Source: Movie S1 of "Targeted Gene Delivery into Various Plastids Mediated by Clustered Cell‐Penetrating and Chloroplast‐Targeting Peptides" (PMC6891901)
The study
The authors mix plasmid DNA with two short peptides, a chloroplast-targeting peptide (KH9-OEP34) and a cell-penetrating peptide (BP100), infiltrate the resulting sub-micrometre complexes into intact plant tissues, and test where the DNA goes and whether reporter genes are expressed.

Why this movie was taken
It is part of the work on the subcellular distribution of the complexes. Cy3-labelled plasmid DNA/peptide complexes were infiltrated with a needleless syringe into Nicotiana benthamiana leaves, and live leaf cells were imaged by confocal microscopy 2 hours later. Cyan is Cy3 on the plasmid DNA; magenta is chlorophyll autofluorescence, marking chloroplasts. The grey image beneath appears to be transmitted light (not stated). Single panel, no control alongside. Twenty images were collected within 76 s, about 4 s apart; the printed clock runs from 00:00 to 76:00, apparently in seconds. Scale bar 5 µm.

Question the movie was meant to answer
Where are the labelled DNA complexes in the cell relative to the chloroplasts, and do their positions or the signals change over about a minute?

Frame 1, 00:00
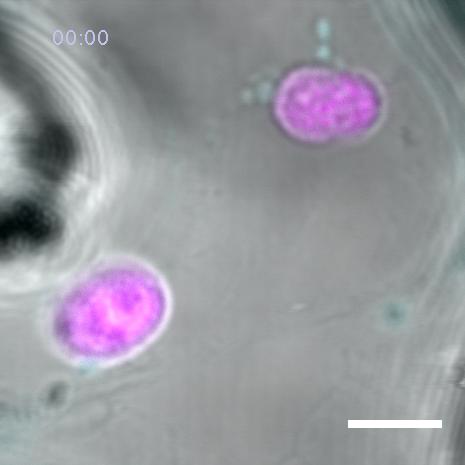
A living leaf cell is handling foreign DNA here, two hours after infiltration. Syringe pressure fills the air spaces between cells with DNA/peptide complexes, which must then cross the wall and plasma membrane. BP100 is meant to aid membrane passage, and KH9-OEP34 both condenses the DNA through its lysine-rich part and carries a targeting sequence from a chloroplast outer-envelope protein. In such cells a large vacuole usually presses the cytoplasm into a thin layer and strands, where actin and myosin move organelles, so a complex could reach a chloroplast by specific binding or simply by being carried alongside it.

Two chloroplasts, each about 5–6 µm long, lie well apart. Their grainy chlorophyll signal fits stacked thylakoids, and the upper one is slightly waisted, perhaps an early division constriction. Cy3-DNA sits in small puncta beside this upper chloroplast, a pair off its upper side and a cluster at one end, with a fainter patch at the edge of the lower one. No punctum is clearly inside, but under the strong chlorophyll signal both chloroplasts already carry diffuse Cy3-channel signal well above their surroundings, more in the lower one. This could be imported DNA, DNA above or below, autofluorescence or chlorophyll bleed-through. Another spot lies near the cell border, where weak diffuse signal could be DNA left in the wall or autofluorescence. Cy3 reports labelled DNA, not whether peptide is still attached. One frame cannot separate binding from chance proximity; shared movement would help.

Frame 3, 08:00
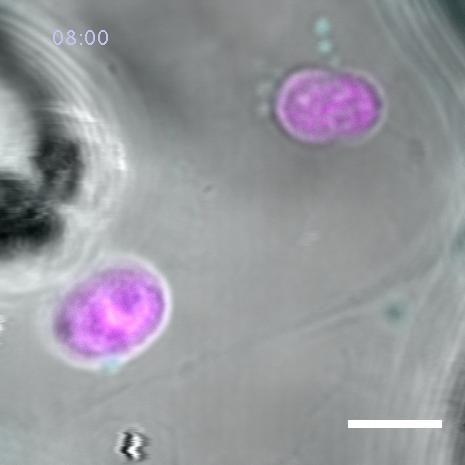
The cytoplasm is being stirred around nearly stationary chloroplasts, and the DNA complexes beside them behave differently from one another. At the lower chloroplast, the Cy3 patch slides about 1.2 µm along the edge in 8 s, stepping the same way in both intervals, while the chloroplast stays put. So this DNA is not fixed to one site on the envelope. It may be loosely held and shifting along the surface, or carried in the thin cytoplasm between chloroplast and vacuole. At roughly 0.15 µm/s, it is far slower than the several µm/s that organelles can reach on actin in other plant cells.

The pair beside the upper chloroplast largely keeps its place, drawing slightly closer together, whereas the end cluster rearranges against the chloroplast and dims, perhaps partly by leaving focus. Small unlabelled bodies change position and a thin, probably cytoplasmic, strand becomes clearer across the cell, consistent with active streaming. No Cy3 has visibly entered either chloroplast.

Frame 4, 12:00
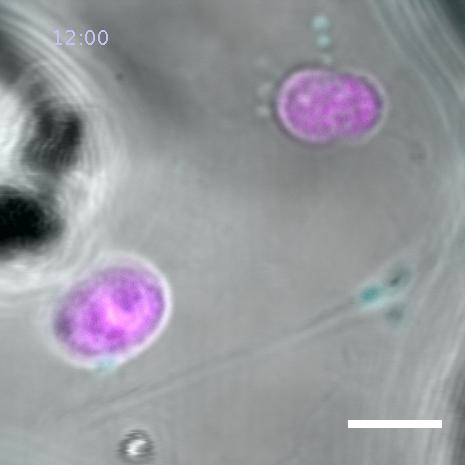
Fast traffic along a transvacuolar strand now joins the slow drift at the chloroplasts. Within 4 s, two Cy3-positive bodies appear beside the lone spot near the cell border, just where the strand meets the peripheral cytoplasm, and the strand itself looks sharper and fuller. They probably came in on actin and myosin. A Cy3 spot at the border is no longer evident, and if it is one of them, it covered about 4–5 µm at roughly 1 µm/s; arrival from another focal plane is equally possible. These bodies also show dark in transmitted light, so they may be organelles or vesicles carrying DNA, for example after endocytosis, rather than bare complexes.

At the lower chloroplast, the Cy3 patch stops advancing and slips back by about 0.3 µm along the edge, so its drift is not one-way. The pair above the other chloroplast draws closer together and shifts slightly away from it while the chloroplast stays still, which argues against tight envelope binding. Chlorophyll signal has already fallen by about a fifth in both chloroplasts since the start, probably from bleaching by the scanning laser, while their diffuse Cy3-channel signal has not fallen with it. That argues against simple chlorophyll bleed-through, but not against other autofluorescence.

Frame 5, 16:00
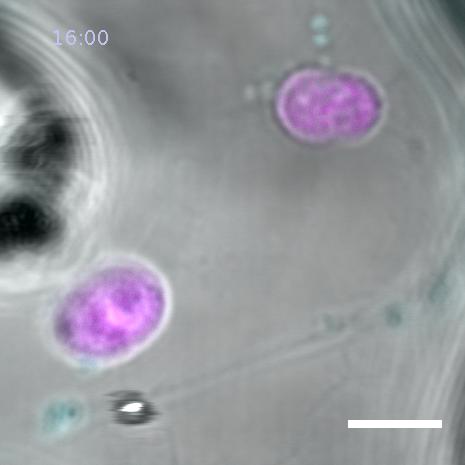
The cluster where the strand meets the peripheral cytoplasm has broken up within 4 s, so that junction was a brief stop rather than a site where DNA was held. One Cy3 body stays almost in place, a fainter one now lies along the strand, and another sits at the cell border, so traffic probably runs both ways. Near the strand's far end, a diffuse Cy3-positive body about 2 µm across has appeared. If it is the former bright spot, it travelled roughly 17 µm at over 4 µm/s, at the top of the range reported for streaming in Arabidopsis (up to 4 µm/s, PMC4591342), so a different body entering from another focal plane is at least as likely. An unlabelled refractile body also moves about 2 µm toward the strand, its smeared outline suggesting motion during the scan.

The Cy3 patch at the lower chloroplast slides back about 1 µm along the edge and regains the place it held at the start. A patch that goes out and returns while staying against the envelope fits loose retention at the surface, or a small pocket of cytoplasm rocking beside the organelle, rather than steady carriage past it. The new body remains about 2 µm from that chloroplast. Neither chloroplast moves, and no punctum is seen entering one; their diffuse Cy3-channel signal is steady.

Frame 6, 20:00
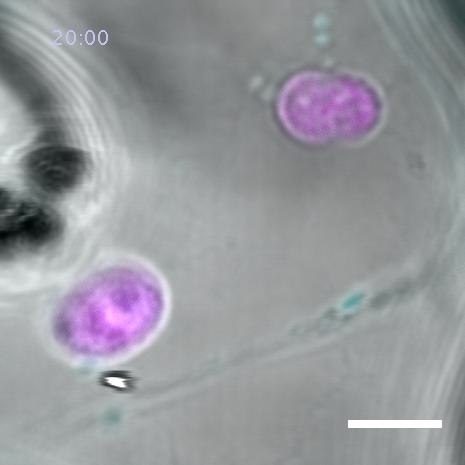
The transvacuolar strand has become a busy track. Within 4 s it thickens and fills with a file of small granular bodies where it leaves the peripheral cytoplasm, consistent with organelles being drawn in by streaming. Among them lies a brighter Cy3-positive body, elongated along the strand, while the separate Cy3 bodies near that junction are gone. If it is one of these, it moved about 1.5–2.5 µm at 0.4–0.6 µm/s, but merging or a different body rising into focus would look similar. Sharing the strand with unlabelled cargo suggests general cytoplasmic transport rather than chloroplast-directed delivery.

At the far end, the diffuse Cy3 body is replaced by a smaller spot beside the strand, roughly 2.7 µm away, possibly the same one. The refractile body moves about 1.6 µm, stopping near the lower chloroplast's Cy3 patch. That patch now pauses where it began, so whatever lets it slide is intermittent. The Cy3 pair above the other chloroplast barely moves, and no punctum is seen entering either chloroplast.

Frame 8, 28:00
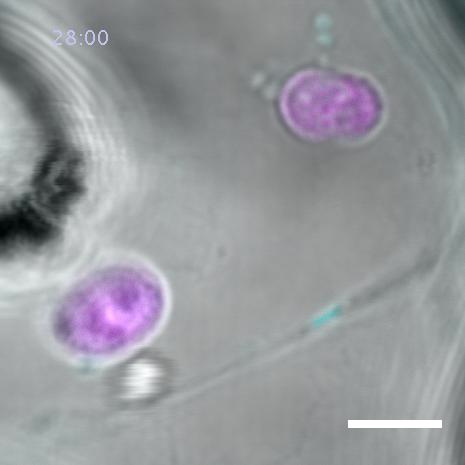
The strand is carrying cargo in pulses, not feeding DNA steadily toward a chloroplast. The file of granules and its Cy3 body cleared within 4 s, leaving the strand nearly empty as a stretched Cy3 streak appeared beyond its far end. Four seconds later that streak had faded and a bright Cy3 body lay along the now straighter strand. It is only about 1.7 µm from the earlier position, but the empty strand between makes slow creeping unlikely: this is probably another body, or the same one returning into focus.

The refractile body moved about 2.5 µm, then 1.4 µm partly back while defocusing beside the lower chloroplast. This reversal fits a vacuolar particle jostled by diffusion or flow better than motor transport.

The lower chloroplast and its Cy3 patch hold still. The upper chloroplast, its Cy3 pair and end cluster shift together by roughly 0.15 µm, weak evidence of tethering or of shared cytoplasm. Chlorophyll signal is now down by nearly 40% in both chloroplasts while their diffuse Cy3-channel signal stays level, so that signal does not simply follow chlorophyll; no punctum is seen entering.

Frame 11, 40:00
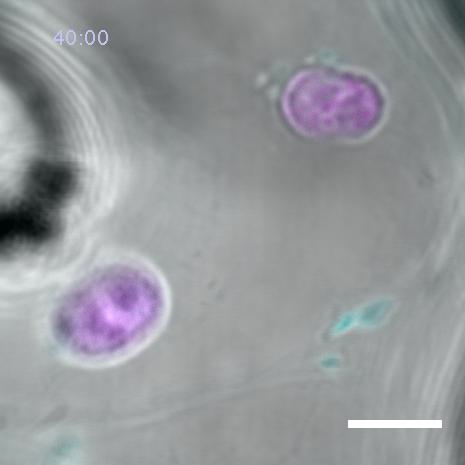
The cell is rerouting its cytoplasmic traffic, and the DNA beside the upper chloroplast moves independently of that organelle. Over 12 s the Cy3 pair leaves its place, draws about 1.3 µm toward the chloroplast and becomes one faint patch at its edge, most of the move falling between 32 and 36 s. The chloroplast barely shifts, so the small shared movement I noted earlier did not mean a rigid tether. Capture by the envelope, or drift in the surrounding cytoplasm, could explain the approach.

The lower chloroplast's patch also leaves its place, but in the direction opposite to its first advance: it slides almost 2 µm along the edge toward the chloroplast's end and fades, probably from loosening or focus change rather than import. It has now followed the envelope both ways, which fits a cargo held loosely at the surface. The strand bows sideways by about 2.5 µm and thins, probably as its actin bundles rearrange. Cy3 bodies change places every 4 s, too far apart to track; two now abut near the cell border. The refractile body sweeps over 4 µm in 4 s and leaves, favouring flow over diffusion. No punctum is seen entering either chloroplast.

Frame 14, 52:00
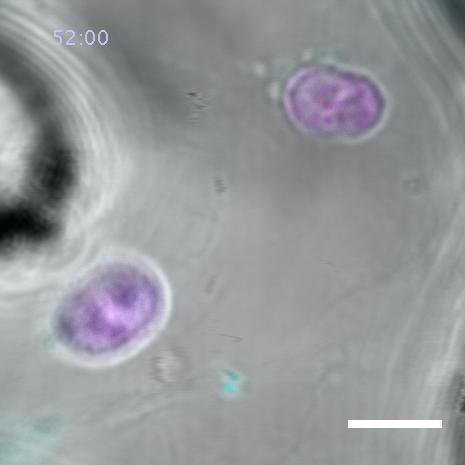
Streaming keeps shuttling DNA past the chloroplasts, while the small amount already beside the upper one stays put. Two elongated Cy3 bodies lie along the strand at 44 s, nearer its far end, then two lie nearer the cell border at 48 s, and one compact body sits midway at 52 s. If these are the same bodies in the same order, they went about 6–7 µm toward the border and 3–6.5 µm back, at roughly 1–2 µm/s, fitting actin tracks of mixed polarity; in other N. benthamiana leaf cells Golgi, mitochondria and vesicles average 0.6–1.5 µm/s (PMC4591342). Successive different cargoes would look similar. The strand widens with granules at 44 s, then fades near the border, so its path is still being remodelled or leaving focus.

The faint patch that joined the upper chloroplast persists for 12 s, modestly favouring retention over passing drift, though slow local cytoplasm could hold it too. Faint Cy3 remains at the lower chloroplast's end. A refractile body reappears nearby, and several unlabelled particles have jagged outlines from moving during the scan. No punctum is seen entering either chloroplast. Chlorophyll signal has dropped by more than half in both since the start, yet their diffuse Cy3-channel signal is undiminished.

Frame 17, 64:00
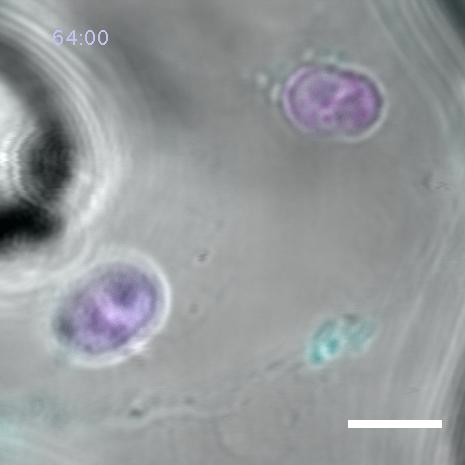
The cell sends its largest pulse of Cy3-labelled cargo yet along the strand, and it passes the lower chloroplast without delivering a visible punctum. A broad Cy3 mass reaches the strand from the cell border at 56 s. By 60 s bright, elongated Cy3 bodies and unlabelled granules crowd the strand about 2 µm from that chloroplast, and a second mass, some 5 µm long and just as bright overall, lies beyond its other end. By 64 s both have cleared, leaving a grainy Cy3 cluster nearly 4 µm long back toward the border and only a faint haze at the far end. If the first group and this cluster are the same, it travelled roughly 9–12 µm in and 7 µm back at about 2–3 µm/s, fitting two-way actin-myosin traffic; separate groups remain possible. Its several puncta and dark granules suggest clumped vesicles or organelles carrying DNA rather than one complex. A Cy3 streak also crosses a part of the cell away from the strand at 60 s, so other routes carry DNA too.

The upper chloroplast keeps its faint Cy3 patch, now for 24 s and through this surge, which strengthens retention over passing drift. The unlabelled refractile body now lies against the lower chloroplast, so contact alone need not mean targeting. Diffuse Cy3-channel signal inside both chloroplasts is slightly up as chlorophyll keeps falling, a change shared by both and therefore not tied to this pulse.

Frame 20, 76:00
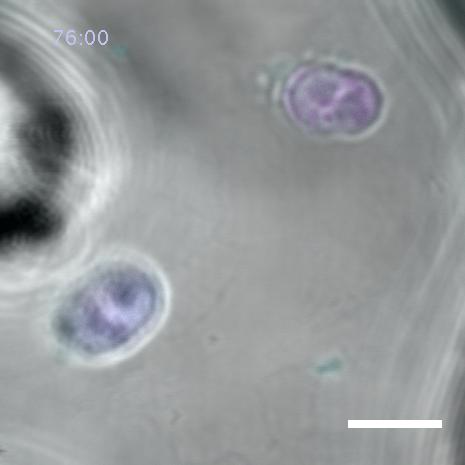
The cell breaks up its large Cy3 cargo, and two-way traffic wanes in this plane. By 68 s the cluster near the border has separated into two groups, which fits vesicles or organelles clumped loosely. By 72 s an elongated pair lies a little over 2 µm from the lower chloroplast. If it left the cluster, it covered 5–6 µm at about 1.4 µm/s, but by 76 s it has gone without stopping and the strand has faded. A small body stays near the border, while another Cy3 spot appears away from the strand, so other routes also carry DNA.

At the upper chloroplast the faint edge patch dims steadily and is no longer distinct at 76 s, while a second faint patch at its end, about 3 µm away, persists and is slightly brighter. The two coexisted, so this is not one patch moving; the first probably bleached, dispersed or left focus. Both chloroplasts turn from chlorophyll-dominated toward Cy3-channel signal, the lower one more strikingly. Most of this is chlorophyll loss, about 70–75% since the start, over a modest Cy3-channel rise of roughly 15–25%. Import is one reading, but in Marchantia chloroplasts bleaching chlorophyll for 30 s raised autofluorescence at about 480–620 nm (PMC4814121), a range that includes Cy3 emission. A shared, smooth rise fits that at least as well.

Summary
A living leaf cell is moving foreign DNA through its cytoplasm while its chloroplasts stay almost still. Two hours after infiltration, Cy3-DNA lies in two clear settings. Beside the chloroplasts, small patches move slowly and independently: one slides 1.3 µm along the lower chloroplast's edge by 8 s, returns to its start by 16 s, then goes almost 2 µm the other way by 40 s, while the pair above the upper chloroplast holds until about 32 s, then draws in to a faint edge patch that dims after 64 s. Along a transvacuolar strand, brighter Cy3 bodies arrive, clump, split and apparently reverse from 12 to 72 s. If successive bodies are the same, most moved at 1–2 µm/s, like actin-myosin-driven organelles in this species (means 0.6–1.5 µm/s, PMC4591342). A large pulse passed the lower chloroplast at 60 s without visibly delivering a punctum, and the strand had faded by 76 s. A third, diffuse Cy3-channel signal fills both chloroplasts from the first frame, masked by chlorophyll. Chlorophyll signal fell by about 70–75% in both while this signal rose modestly. How DNA entered the cell was not seen.

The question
The movie answers this partly. Labelled DNA is punctate, some beside chloroplasts (0, 12 and 28 s) and much on the strand (12, 28 and 60 s). Its positions clearly change within a minute: the strand bodies quickly, the chloroplast-side patches slowly. The signals change too: chlorophyll dims steadily in both chloroplasts, and their diffuse Cy3-channel signal, present from 0 s, rises by roughly 15–25%. No punctum is seen crossing an envelope. The diffuse signal does not fall with chlorophyll, so simple bleed-through is unlikely, but it could be imported Cy3, DNA above or below, or other autofluorescence. Related complexes in Arabidopsis reached chloroplast surfaces within 6 h and were engulfed by the outer envelope (PMC8678410); no such engulfment is visible here at 2 h. Binding and targeting are not shown; an untargeted or label-free control and z-stacks are missing.

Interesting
First, both chloroplasts turn toward Cy3-channel signal, mainly because chlorophyll is lost; the lower one looks more changed because its Cy3-channel signal was higher throughout. The rise could mean DNA uptake, but bleaching chlorophyll raised autofluorescence at about 480–620 nm in Marchantia chloroplasts (PMC4814121). I am confident of the shift, not its cause. Unlabelled leaves under identical illumination, separate-channel intensities and spectral or time-gated imaging would test it.

Second, Cy3 cargo on the strand often coincides with dark granules (12, 52 and 60–64 s). DNA may ride in endosomes or on organelles, so it might still need to escape a membrane. I am moderately sure of the association, unsure of their identity. Endosome and mitochondrial markers, with latrunculin to block actin, would test this.

Third, small bodies at the upper chloroplast's end lose most Cy3 by 8 s yet stay visible in transmitted light through 76 s, and a faint Cy3 patch slowly builds beside them. They may be organelles that DNA touched transiently, or complexes whose dye bleached or left focus. My confidence is low. Labelling peptide and DNA separately, with peroxisome or mitochondrial markers, would distinguish these.

